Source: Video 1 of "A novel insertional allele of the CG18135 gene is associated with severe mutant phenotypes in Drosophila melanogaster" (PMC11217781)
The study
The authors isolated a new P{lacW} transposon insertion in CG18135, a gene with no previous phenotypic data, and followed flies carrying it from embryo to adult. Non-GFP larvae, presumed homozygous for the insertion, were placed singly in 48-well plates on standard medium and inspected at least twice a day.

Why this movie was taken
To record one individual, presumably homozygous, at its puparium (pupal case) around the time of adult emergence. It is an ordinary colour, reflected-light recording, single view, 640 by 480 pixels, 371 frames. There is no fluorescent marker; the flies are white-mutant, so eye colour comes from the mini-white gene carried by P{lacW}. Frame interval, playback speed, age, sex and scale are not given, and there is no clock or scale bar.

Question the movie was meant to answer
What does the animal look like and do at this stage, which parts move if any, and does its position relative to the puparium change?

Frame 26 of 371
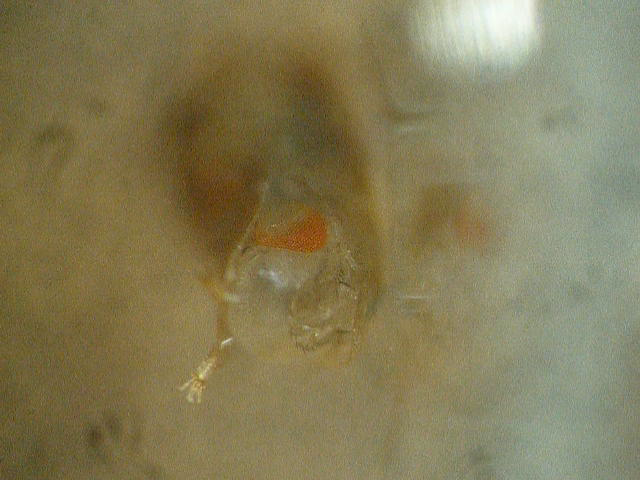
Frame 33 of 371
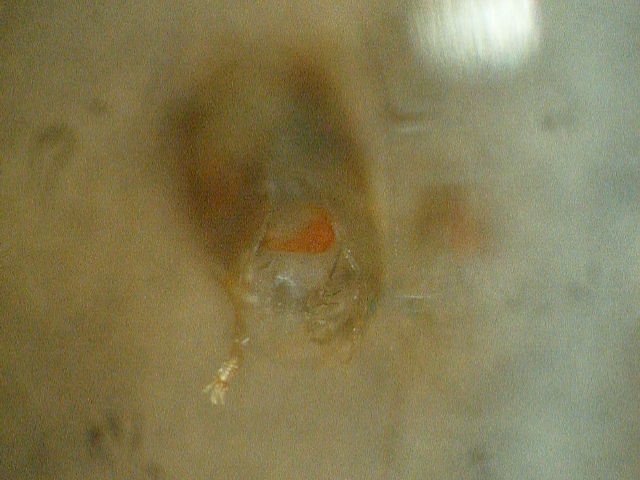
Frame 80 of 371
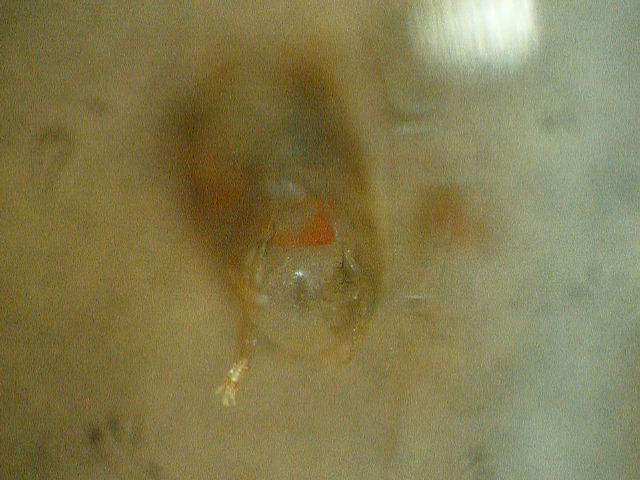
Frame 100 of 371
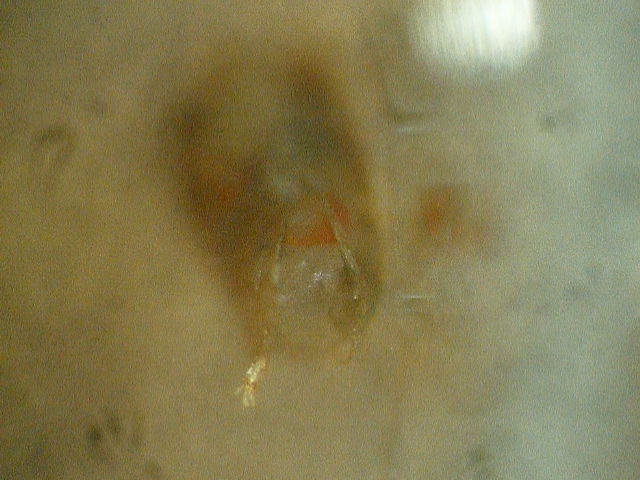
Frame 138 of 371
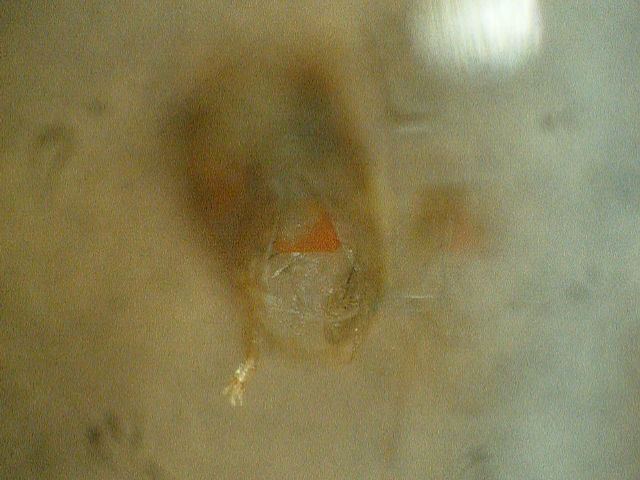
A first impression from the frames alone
The fly runs a closely repeated multi-step pumping sequence without gaining ground. Seen: full globe, emptying, rest, head withdrawal, sideways shift with inward case-edge swing, two bucklings about 16 frames apart, refill, full globe. This order occurs once completely and almost completely again. Frames 127/307, 138/318, 159/339 and 191/371 look nearly the same, yet the eye returns to its starting place. Inference: a patterned motor programme controls the head, and whatever is missing may be the forward thrust, or the body may be held back. Known from PMC7225733, as cited in the notes: flies lacking eclosion hormone can inflate the ptilinum without finishing exit. Any resemblance is a guess, and a normal but unfinished attempt remains possible.

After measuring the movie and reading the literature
Trapped mutant fly repeats an orderly pumping cycle
One fly, presumed to carry two mutant copies of CG18135, sits in its opened pupal case and goes through one full and one nearly full round of the same inflating, emptying, crumpling and refilling of its head sac, with no lasting change of position in the picture.

What cannot be tested comes first. There is no control, clock, view of the abdomen or ending, so nothing here shows that this fly behaves abnormally or why it stays put.

When a fly leaves its puparium it pumps blood into a forehead sac, the ptilinum, to force the lid, then works its body out. This clip shows one presumed CG18135 homozygote with the lid open and the sac in view.

The reader's sequence is real, in 2 of 2 cycles, one complete and one nearly so. The sac is a smooth globe, empties, rests, the head draws back and sideways as the case edge swings in, the sac crumples twice 16-18 frames apart, then refills. The fingered tip on the case edge, probably a larval spiracle, has autocorrelation 0.91 at about 183 frames. Matching events recur after 173 to 193 frames; these unequal lags and the frame comparisons rule out a loop. Of all 720 ways to order the second cycle's six blocks, the true one fits best, though the runner-up is only 2.7% worse. The rest phase repeats poorly, and automatic peaks only partly recover the double buckling.

At matched phases the eye is back within 3.4 pixels, and its sharpness agrees closely in four of five phases. Its visible patch is slightly larger in the second cycle in three phases, so a small advance towards the camera remains possible.

A patterned pump command is a natural inference. Missing thrust, a stuck body and a normal pause between efforts remain about equally open: the abdomen is blurred and my attempt to measure body motion did no better than static background.

The other movie shows a freed fly on its back. Its kicking gives no recurrence peak, while a repeat planted in the same film is found. The animals, stages and body parts differ, so this is a contrast and not a control.

The paper reports that nine of 13 adults only open or partly leave the case. Figure 2A shows one with a pale dome on the head that looks like an inflated ptilinum, unnamed in the caption. I found no account of pumping in the text; its Discussion stresses unsynchronized movements. Repeated ptilinum inflation without emergence is already described in flies lacking brain eclosion hormone. What is left as new is one more genetic case and a measured order of steps in a single animal. Timed side views of homozygotes, heterozygotes and excision revertants to exit or death would settle it.

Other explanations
Rivals 1-3 concern why no ground is gained and cannot be separated here.
1) Forward thrust missing, head pump spared: about 35%. For: eclosion-hormone precedent. Against: abdomen hidden and blurred; my case-edge shift measure was no cleaner than static background.
2) Body held (adhesion, small opening, weak muscle): about 30%. For: most homozygotes stay captive and some were extracted by hand. Against: not tested by anything in the clip.
3) Normal but unfinished attempt: about 35%. For: two cycles, no clock, no control. Against: high failure rate in the paper.
Rivals to the patterned reading:
4) Passive elastic relaxation or spasm: about 5%. For: buckling itself could be a passive result of emptying. Against: ordered repeat.
5) Loop, drift or refocusing: about 1%. Against: unequal lags, fixed background.
6) Hidden progress along the line of sight: about 10%. Against: same-phase eye sharpness nearly equal in four of five phases; at the first globe the later frames are less sharp and the eye patch smaller (838 vs 918 px), which is no sign of advance but not a calibrated depth test, and the early frames overlap the brightness change. Eye patch is slightly larger in cycle 2 in three phases (786 vs 715, 612 vs 576, 149 vs 92), so a small gain stays possible.

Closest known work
Nearest, PMC7225733 (opened, passages): Eh nulls rescued in Inka cells open the operculum, repeatedly inflate the ptilinum and fail or only partly emerge, with sporadic abdominal contractions; wild-type alongside. Same: repeated inflation, open lid, no exit seen. Different: gene; abdomen scored there; no sub-step order or cycle comparison in the passages read. Left as new: the same kind of behaviour in one presumed CG18135 homozygote, and a measured two-cycle order with double buckling.
PMC5390904 (opened, passages): cabeza (FUS) mutants try and fail to leave the case, with motor trouble when freed. Different: no ptilinum text found.
PMC12393706 (opened by keyword): only bibliography hits.
Miyan 1989, cited by PMC7225733: not opened, a lead; it may already describe the pump cycle.

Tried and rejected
Loop, splice or drift: rejected. Body motion inside the case by edge shifts: uninformative, as static background gave comparable cycle-to-cycle correlation. Automatic buckling count: only partly agreed with the eye, so frame sheets were used. First order test, 60 random shuffles, replaced by all 720 orders. Bright fingered tip as a fly leg: judged less likely than an anterior spiracle, not proven. Ten searches (27 and related) found no open paper giving wild-type ptilinum cycle timing.

